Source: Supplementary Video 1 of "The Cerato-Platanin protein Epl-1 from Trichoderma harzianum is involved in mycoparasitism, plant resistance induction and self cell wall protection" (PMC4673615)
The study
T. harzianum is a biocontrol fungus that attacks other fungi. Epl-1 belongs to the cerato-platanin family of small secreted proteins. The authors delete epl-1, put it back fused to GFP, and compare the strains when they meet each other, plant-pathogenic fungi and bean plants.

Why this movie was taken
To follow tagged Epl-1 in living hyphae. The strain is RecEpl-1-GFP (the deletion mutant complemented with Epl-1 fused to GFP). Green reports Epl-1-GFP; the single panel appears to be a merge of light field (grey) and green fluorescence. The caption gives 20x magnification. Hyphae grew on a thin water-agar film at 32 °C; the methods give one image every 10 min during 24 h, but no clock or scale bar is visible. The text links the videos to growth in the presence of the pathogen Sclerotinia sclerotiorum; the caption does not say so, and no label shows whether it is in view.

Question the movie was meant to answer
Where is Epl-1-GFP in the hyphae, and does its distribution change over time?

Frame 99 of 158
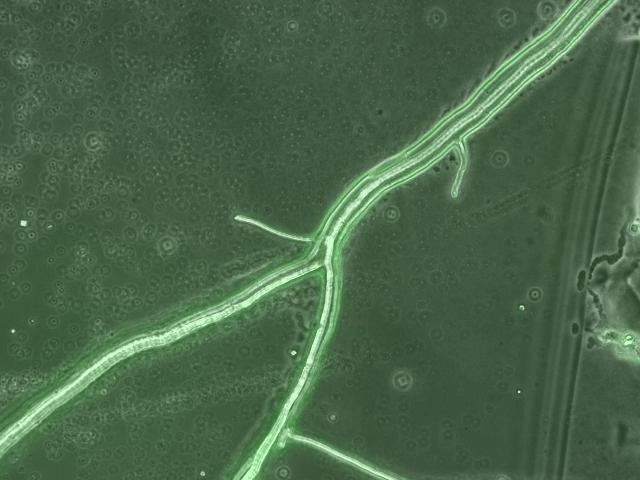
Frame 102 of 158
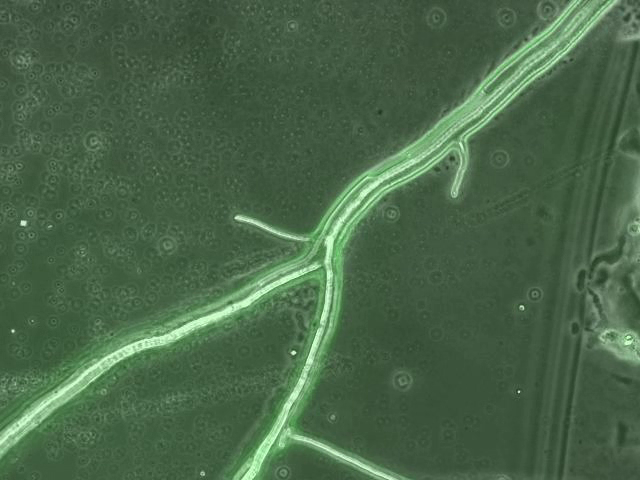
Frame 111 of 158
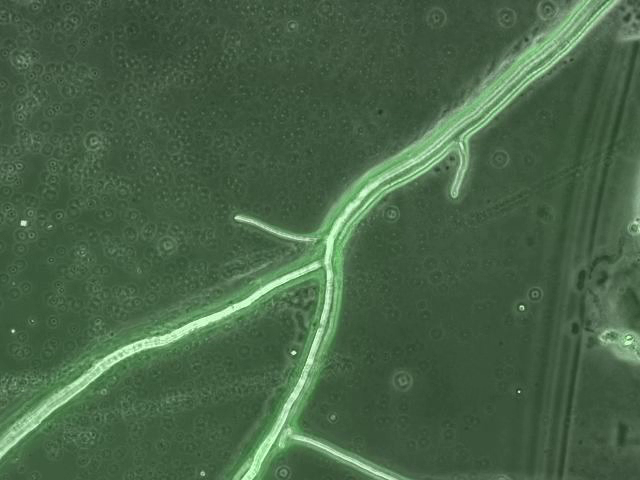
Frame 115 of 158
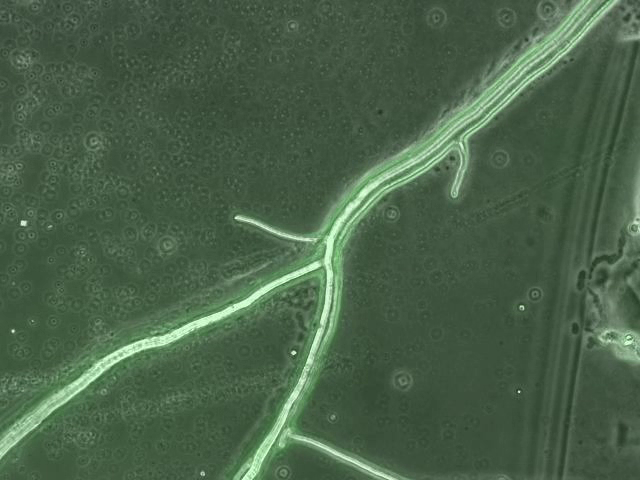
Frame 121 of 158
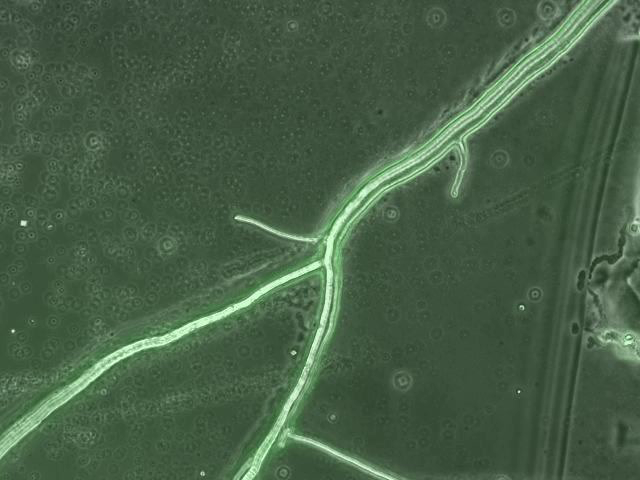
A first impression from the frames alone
One hypha fails compartment by compartment, out of neighbour order. Frames: stretches of one hypha lose their paired margins and flatten in single steps at frames 99, 102 (two separated stretches), 103, 107 and 111. The stretch between the two lost at 102 is still filled at that time. The adjacent hyphae keep their margins, and the lost width never returns. Knowledge: septal pores in ascomycetes can be plugged beside wounds, which would confine each loss. Inference: a wound passed from cell to neighbouring cell would not skip a compartment. Each compartment therefore probably crosses its own threshold (turgor loss, wall buckling or programmed death) under a stress shared along the hypha. The background does not mention it.

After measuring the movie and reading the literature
A fungal thread collapses cell by cell
In a film lasting about a day, one fungal thread flattened in six sharp-edged lengths within roughly two hours; one of the six failed while the lengths on both sides were still full, and the threads beside it kept their shape.

What cannot be tested comes first: no viability, turgor, pore or humidity measurement exists, no control movie, and only one hypha collapsed. The cause is therefore inference.

The observation itself is sound. Septa divide an ascomycete hypha into compartments whose pores can be plugged. Straightening the outer hypha and mapping profile change over every frame shows that 6 of 6 lengths in view flattened, each in one step: C at 99, B and E at 102, D at 103, A at 107, F at 111, in spatial order A to F. Video 2 is the same field, separately exposed at twice the scale; 4 of the 4 lengths it contains have the same frames. That excludes an encoding artefact but is no second specimen.

The lengths are compartments where this can be checked. Cross-lines seen before collapse agree with 3 of 5 internal edges, a mark lies 8 px from a fourth, and E/F is unchecked. Intact stubs ending squarely beside a flattened length argue against sliding.

"Out of neighbour order" is true for 1 of 6: E collapsed while D and F were filled. The other four later failures followed an adjacent one, as spread would predict. E led D by one frame, and flattening need not date death; D could have passed a signal on before it buckled. The skip weakens a simple travelling wound but does not exclude it. Six events within 12 of 158 frames point to a shared cause or to coupling, without separating them.

The culture was not growing where measured: 2 of 2 branch tips are static throughout. The slide is a thin agar film at 32 C and 60% humidity, and the halo beside the hyphae narrows before the first collapse. Drying, ageing or starvation is thus the likeliest stress. Against it: the halo follows focus and widens again late; neighbouring hyphae keep their shape; the content-motion index falls in this hypha but not beside it; and the reported drying of lichen hyphae is gradual. The sharpness index also misbehaves: F and the far part of E hardly change, and A-D rise for a time at frame 121.

The source paper does not report it; Fig. 2, the only main figure of this experiment, shows this field without the flattened state. The nearest known work is septum-limited loss after laser wounding in A. niger. What remains new is a timed, apparently unwounded series in one hypha with one skip. Programmed death and turgor loss are both untested, and nothing here implicates Epl-1.

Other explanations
1. Neighbour-to-neighbour spread with variable delay before visible collapse (about 30%). For: 4 of the 5 later failures (B, D, A, F) follow an adjacent failure; strong clustering. Against: 1 of 5 (E) precedes both neighbours, so a front needs unseen passage through D or another route, such as the adjoining hypha.
2. Regulated cell death, or attack or incompatibility involving another fungus (about 10%). For: a pathogen may be on the slide; other hyphae touch this one. Against: no tip or coiling seen at the collapsing lengths. No death marker, and species identity of this hypha is not independently shown.
3. Hypha slid under its neighbour or left focus (about 4%). For: focus drifts, and the remnants shift towards the neighbour. Against: edges at septa, intact stubs ending squarely beside a flattened length, neighbours' margins kept.
4. Encoding or splice artefact (below 1%). Against: same frames in separately exposed Video 2.

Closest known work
Nearest opened: PMC5519613 (passages), laser damage to A. niger compartments; it cites plugging of about 50% of apical septa and 100% beyond the ninth compartment. Same: septum-limited loss and compartment independence. Differs: imposed wound.
PMC11069582 (passages): drug-induced lysis of tip compartments, confined by plugged septa. Differs: drug, growing tips.
PMC12536064 (passages): lichen hyphae shrink gradually to flattening on severe drying. Differs: SEM, not timed compartment by compartment; gradual, which speaks against equating it with the sudden steps here.
PMC8809332 (passages): septa needed to survive wall stress. Differs: colony survival.
PMC5745230, PMC5656841, PMC6972715: openings from search only, not opened.
Left as new: a timed, apparently unwounded series of compartment collapses along one hypha, with one out of order. The search covers only openly licensed PMC titles and abstracts.

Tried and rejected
Drift and focus: global steps near frames 3, 49, 96-97, 112, 121, 129, not limited to segments. Video 2 as a digital enlargement: rejected. Automatic septum search at 20x failed to single out septa; septa were read by eye at 40x, not blind to the collapse edges, then mapped by coordinates. Content-motion index: fell in this hypha, not in its neighbour. Order statistics: 32 of 720 orders are strictly contiguous; the observed order has one skip and a tie, and one hypha cannot test it. GFP proxy: mixed and confounded by movement of the remnant. A block change at arc 290-380, frames 5-6, during early defocus was not counted as collapse and remains unexplained.

